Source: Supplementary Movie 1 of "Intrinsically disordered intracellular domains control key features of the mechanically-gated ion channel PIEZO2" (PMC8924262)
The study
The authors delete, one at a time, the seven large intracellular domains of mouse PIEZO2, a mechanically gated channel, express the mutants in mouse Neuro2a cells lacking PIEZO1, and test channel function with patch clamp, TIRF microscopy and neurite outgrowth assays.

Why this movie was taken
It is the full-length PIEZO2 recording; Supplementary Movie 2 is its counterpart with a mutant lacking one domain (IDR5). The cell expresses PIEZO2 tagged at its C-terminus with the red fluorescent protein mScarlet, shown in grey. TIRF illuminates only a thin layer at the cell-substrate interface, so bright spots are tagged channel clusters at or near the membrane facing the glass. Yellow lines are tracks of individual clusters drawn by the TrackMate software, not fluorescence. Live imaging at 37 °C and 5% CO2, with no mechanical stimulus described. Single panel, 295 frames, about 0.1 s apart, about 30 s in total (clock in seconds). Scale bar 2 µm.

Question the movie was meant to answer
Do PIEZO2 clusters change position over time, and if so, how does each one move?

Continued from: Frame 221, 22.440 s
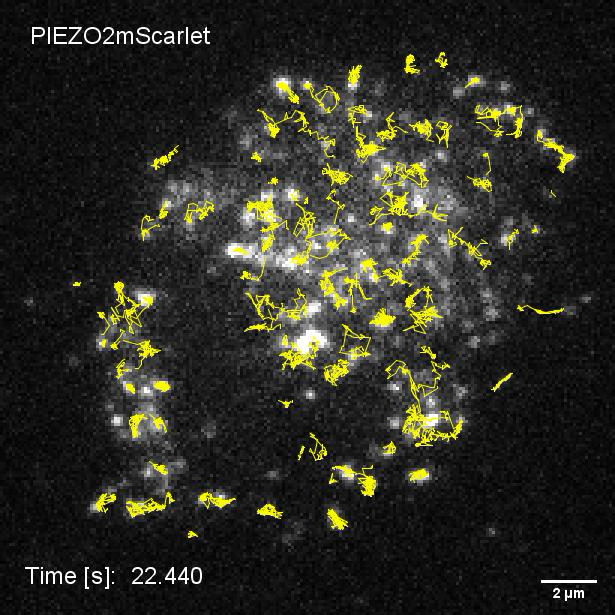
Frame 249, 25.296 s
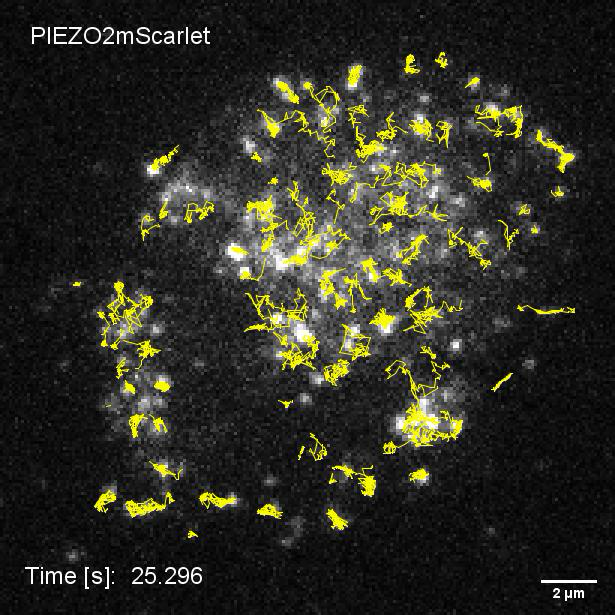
The lower-left PIEZO2 mass reshapes more than it disperses. It stays compact at 22.95 s, opens into an arc of spots by 23.4 s, spreads as a band by about 23.8 s and is a loose group at 24.4 s; an oblique streak then forms at the same site by 24.8 s and shrinks to a bright spot. The site's overall signal falls by less than a fifth, so something local, perhaps a filament-rich region or membrane close to the glass, probably keeps channels or vesicles there while they rearrange.

On the left flank, the outer group present since about 20 s stays bright and joins inner signal in a bar about 3 µm long, so this site holds material for several seconds. Near the lower right, signal rises by more than half from about 22.2 s to a peak near 24 s, out of step with the other sites.

The right-flank cluster reaches its farthest point at about 24.0–24.4 s, roughly 2 µm from where its move began at 14.2 s, then turns and is already about 0.7 µm back by 25.3 s. Its track stays drawn at the turning point, where no cluster now lies. Movement along a filament or with a thin protrusion that extends and retracts would fit this there-and-back path.

At the outer upper left, a bright spot reappears beside a long-static track, so that cluster probably left the TIRF layer and returned, or another took its place.

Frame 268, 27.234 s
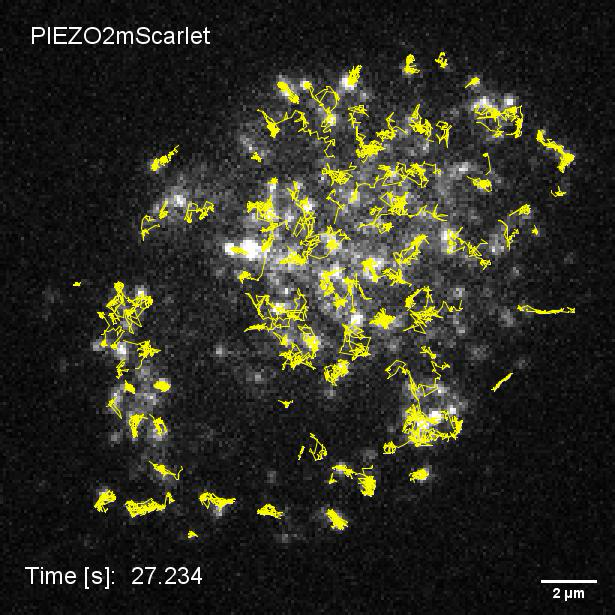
The PIEZO2 cluster that had travelled out on the right flank continues its return. It moves inward through about 0.9 µm and is close to its starting place by 27.0 s, so an outward journey of about 10 s is undone in under 3 s. A short new track follows part of this return. Retraction of a thin protrusion, or reversal of a carrier along a filament, would explain a straight path retraced; in other cells the related channel PIEZO1 is depleted from filopodia (PMC9719557), so a protrusion is only a guess.

On the left flank, the long-lived outer group dims a little at about 25.3–25.8 s, then brightens into a band roughly 1.3 µm long by 26.3 s that lasts to 27.2 s, while the inner column fades. Because the outer group never disappears, no transfer from the column is needed.

The lower-left assembly stays grouped to about 26.8 s and then loosens, and the lower-right group also loosens. In the upper right, a spot stretches into an oblique streak and is gone by 26.3 s. Outside the patch's upper left, a standing group of clusters compacts for about 1 s and opens again.

The sparse-zone cluster that had shifted inward is no longer a clear spot at 25.3 s; by 26.2 s one shines about 0.4 µm away. The trapping therefore lasts about 8 s without interruption, and this later spot may be the same cluster or another.

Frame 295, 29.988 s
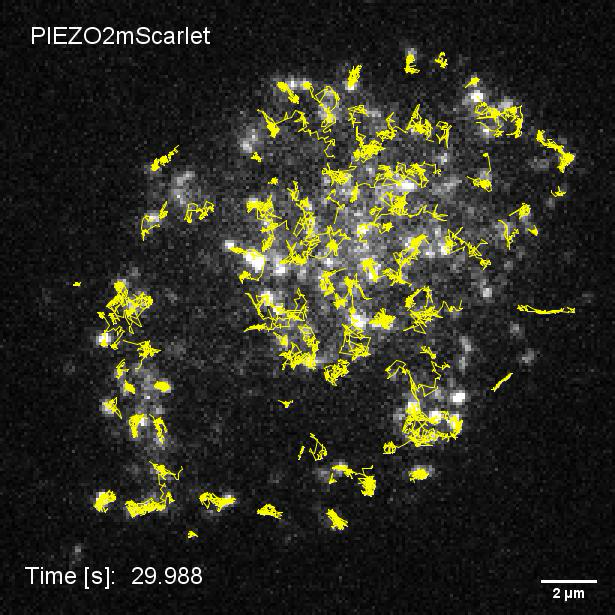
PIEZO2 finishes the recording with the same mixed behaviour and no sign of settling. On the left flank, the outer band shrinks to a dimmer spot by 27.7 s, and separate bright spots occupy this region again by 30.0 s, so the area regains signal although no track shows where it comes from. The patch's left edge now lies about 1 µm farther out than at the start, a slow change beneath the fast rearrangements. The upper-right margin assembly brightens by 27.7 s, then thins after 28.6 s, leaving a compact outer spot. The standing group outside the patch's upper left brightens by 28.9 s and loosens after 29.6 s, so it too compacts and opens repeatedly in one place.

At the lower right, the group brightens again and a bright outer spot holds for nearly 1 s. Near the lower-left margin, a track steps almost 1 µm to join a neighbouring track, so a tracking switch is likely.

Over 30 s, PIEZO2 clusters clearly change position without applied force, many within confined areas and a few in longer excursions. Membrane diffusion, vesicle traffic and local tethering may all contribute; comparison with the IDR5 deletion is needed to test that domain's role.

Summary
PIEZO2 is a trimeric channel whose curved blades are thought to expand and help open the pore under force. Other work finds it tethered to actin, with IDR5 and filamin-B both required (PMC13149025). In this Neuro2a cell, full-length PIEZO2 is already clustered at 0 s, crowded under one region and strung along the margins. The cell's overall outline holds for 30 s, although the crowded patch's left edge creeps about 1 µm outward. Clusters differ in mobility: of those that could be followed for at least 3 s, about 40% stay within 0.5 µm, and few exceed 1 µm. One dim right-flank cluster moves about 2 µm outward along a nearly straight line (14.2–24.0 s) and returns by 27 s. Sparse-side signal shifts 0.7 µm inward by 16.7 s and then holds for about 8 s. In the crowded patch, assemblies gather, stretch and loosen within seconds (3.7, 5.8, 9.9, 22.4 s), out of step with one another. No force was applied, and channel opening was not measured.

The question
PIEZO2 clusters do change position, and the movie shows this clearly; how each one moves, it answers only partly. On average their spread grows more slowly than free diffusion would give (exponent about 0.7), and successive steps tend slightly to reverse, which fits diffusion with confinement. Straight moves of about 0.7–1 µm do occur, but about as often as randomly directed steps of the same length would produce, so they do not show motor transport. Opposing directions and a stable outline argue against whole-cell drift. In the crowded patch, neighbours lie only about 0.7 µm apart, so tracks can switch and long, tangled paths are weak evidence; many drawn tracks also outlast their visible cluster. Work on PIEZO1 likewise finds mobile and immobile clusters, the mobile ones subdiffusive (PMC12820997). This movie alone cannot show IDR5's role. The companion IDR5-deletion cell also has compact and long tracks, but its clusters are sparser, so comparing one cell of each would confuse crowding with mobility.

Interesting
First, the right-flank cluster's slow outward journey and fast return lie beyond most other clusters, so a tracking switch is unlikely. I am confident of the movement, not its cause: a thin protrusion that extends and retracts, or a carrier on a filament, could do this. Co-imaging a membrane marker, actin and microtubules would tell.

Second, bright groups persist or recur at the same places, notably the outer left flank (about 20–27 s) and the lower left (about 20–26 s). Their rapid gathering and loosening is no stronger than independently moving clusters would give by overlapping, so active assembly need not be assumed; the persistence of the sites is more telling. Actin disruption and a plain membrane marker would test local retention against closeness to the glass.

Third, some spots appear or vanish without moving sideways (8.2, 13, 22.4 s), and an upper-left margin spot dims and returns (18.3–19.6 s). Vesicles or membrane moving relative to the glass could explain this. I am moderately sure; fusion is unproven, and dense labelling in TIRF cannot separate surface channels from vesicles just below. Combined TIRF and epifluorescence, or a pH-sensitive extracellular tag, would help.

